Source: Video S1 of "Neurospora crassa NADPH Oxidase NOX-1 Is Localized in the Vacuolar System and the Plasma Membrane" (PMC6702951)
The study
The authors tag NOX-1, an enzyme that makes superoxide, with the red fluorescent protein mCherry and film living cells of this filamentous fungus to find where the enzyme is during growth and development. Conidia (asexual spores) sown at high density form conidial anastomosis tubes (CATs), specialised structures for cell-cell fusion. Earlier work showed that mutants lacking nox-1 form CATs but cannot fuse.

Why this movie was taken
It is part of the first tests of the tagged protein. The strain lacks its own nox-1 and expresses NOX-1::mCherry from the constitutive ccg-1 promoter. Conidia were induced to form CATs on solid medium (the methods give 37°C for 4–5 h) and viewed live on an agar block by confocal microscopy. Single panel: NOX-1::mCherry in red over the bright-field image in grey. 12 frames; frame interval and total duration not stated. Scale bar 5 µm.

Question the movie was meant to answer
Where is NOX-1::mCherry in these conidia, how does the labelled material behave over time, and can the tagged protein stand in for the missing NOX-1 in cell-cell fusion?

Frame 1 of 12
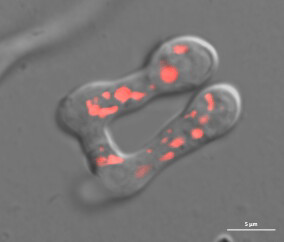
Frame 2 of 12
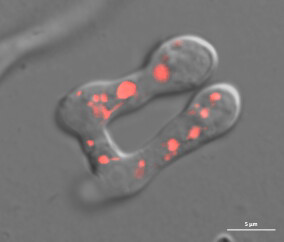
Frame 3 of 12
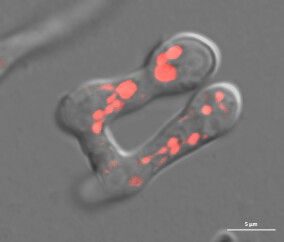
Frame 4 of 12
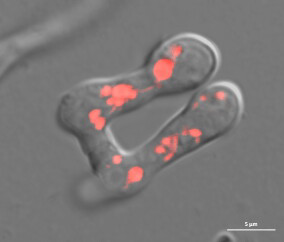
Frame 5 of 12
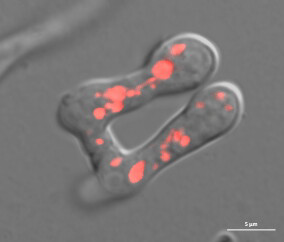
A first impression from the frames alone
A labelled compartment keeps returning to one station beside the bridge mouth and does not enter. Seen: a NOX-1::mCherry body occupies nearly the same spot in every frame. It is faint in frames 1-3, large and teardrop-shaped in 4-5, paired in 6, small in 7, large in 8, the bulb of a tapered body in 9, small in 10, and large again by 11-12. Its shape and size change, and its neighbours join and leave, but the site stays occupied while the bridge beside it empties of large bodies. The notes describe the individual shapes but not the fixed site. Inference: this could be a docking or sorting station, held by a cytoskeletal focus, an ER contact or the unlabelled round organelle next to it, where compartments collect at the entrance of a fusion pore. Alternative: the bend simply traps large organelles, and focus changes create the apparent filling and emptying.

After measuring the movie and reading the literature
Red vacuole-like bodies end beside fusion bridge
In one pair of fused fungal spores, red-labelled vacuole-like bodies are found near one bend beside the connecting bridge in all 12 frames, but other places are occupied as much or more, so the film gives no good reason to call the bend a docking site.

When two Neurospora spores fuse through a conidial anastomosis tube, their contents can mix. The first reader saw a NOX-1::mCherry body return to one place beside the lower mouth of the bridge and suggested a docking or sorting station. The tests that would decide this (3D stacks, a known frame interval, more fused pairs, unfused bent cells) cannot be run on these files.

Part of the observation is in the pixels. After correcting drift of up to 3 pixels, a labelled peak lies within 1.1 µm of the site in 12 of 12 frames, and label in the bridge falls from 222 pixels in frame 1 to 0-18 from frame 7. But the occupant is not one fixed body. It is faint in frames 1-2, two objects straddling the spot in frame 3, and often the end of a longer string later.

Nor is the site special. The upper conidium and upper tube are occupied in 12 of 12 frames, and other points of the same arm in 10-11. Shuffling frames along the arm gives as high a peak by chance (p = 0.40). With the empty end cut off, p is 0.04-0.35 for the profile and 0.04-0.17 for the site, depending on threshold, for a place chosen after looking. The same test finds a planted fixed body.

The site lies where the row of bodies ends. Label is nearly absent from the blunt ends of both cells. I first read the steady front edge as a boundary, but the far end of the row is just as steady. The paper reports absence from the tip in germinating conidia and vacuolar identity during CAT induction. Whether that causes the empty ends here is untested: these ends may not be growing, label fills the pale zone in Video 2, and Fig. S3B shows bodies crowded in a bent germling. The bend or the round unlabelled organelle may play a part, though label does not fill the organelle's place after it leaves the plane.

Focus change may explain the faint-to-bright change and some of the emptying. 'Does not enter' is too wide: bodies sit at the mouth in frames 1-5 and small label is inside in frames 2-6.

In Fusarium, vacuoles were filmed crossing fused CATs, and Neurospora prevacuolar compartments are already proposed as sorting centres that hold position behind the tip. A weak station in this one pair is not excluded, but nothing here favours it.

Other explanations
1. The bend or the unlabelled round organelle traps or blocks large bodies, about 17%, and may add to the above. For: a ring-shaped organelle (perhaps a nucleus; inferred) lies at about (112,177) in frames 1-6; Fig. S3B, a single still, shows bodies crowded in a bent germling. Against: from frame 7 the organelle is not seen in the plane, yet label does not fill its place (blunt-end area 0-14 px).
2. Focus or plane change alone, about 10%. For: single plane, faint patches in frames 1-2, the organelle fading at frames 6-7, y-drift up to 3 px, 25-43% of red pixels at 250 or above. Against: outlines register at 0.88-0.97, and total red varies only about 1.5-fold. It cannot be excluded for the faint-to-bright change or for the bridge emptying.
3. Docking or sorting station at the pore, about 6%. For: a body within 1.1 µm in 12 of 12 frames; site p = 0.04 at one of three thresholds. Against: no excess at the other two thresholds, no single lasting body, and the most fully occupied places (12/12, upper cell) are elsewhere.
The remainder is a mixture or unknown.

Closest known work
PMC6702951 (opened): same movie; reports tip exclusion, motion, shape change and vacuolar identity; no fixed site. PMC5937734 (Fusarium oxysporum CATs; passages opened), the nearest: vacuoles move through fused CATs, a small one pinching off a larger one and elongating through the connection over minutes; different species and dye; no pore-side station in the passages read. PMC10124863 (Neurospora prevacuolar compartments; passages opened): they change shape in seconds, keep their position relative to the growing tip and are proposed as vesicle-sorting centres; these are in growing hyphae, about 25 µm behind the tip, not in fused germlings. PMC12561907 (CSR-3; not opened, abstract opening): pore stability, not organelles. What is left as new: only an unproven preference for one bend in one pair.

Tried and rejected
Drift as the cause of the fixed site: rejected, it survives registration. Profile variance with the empty end included gave 0 of 4,000 shuffles, but it mostly measures the empty end; cutting that off removed most of the effect. A steady front edge as evidence for a boundary rule: withdrawn, because the far end is equally steady. Tip exclusion as a settled cause: downgraded by Video 2 and Fig. S3B. The red-occupancy count in Video 3 was not used, since its threshold picks up diffuse signal; that cluster was judged by eye. Tracking single bodies was not attempted: lag-1 profile correlation is only 0.55.

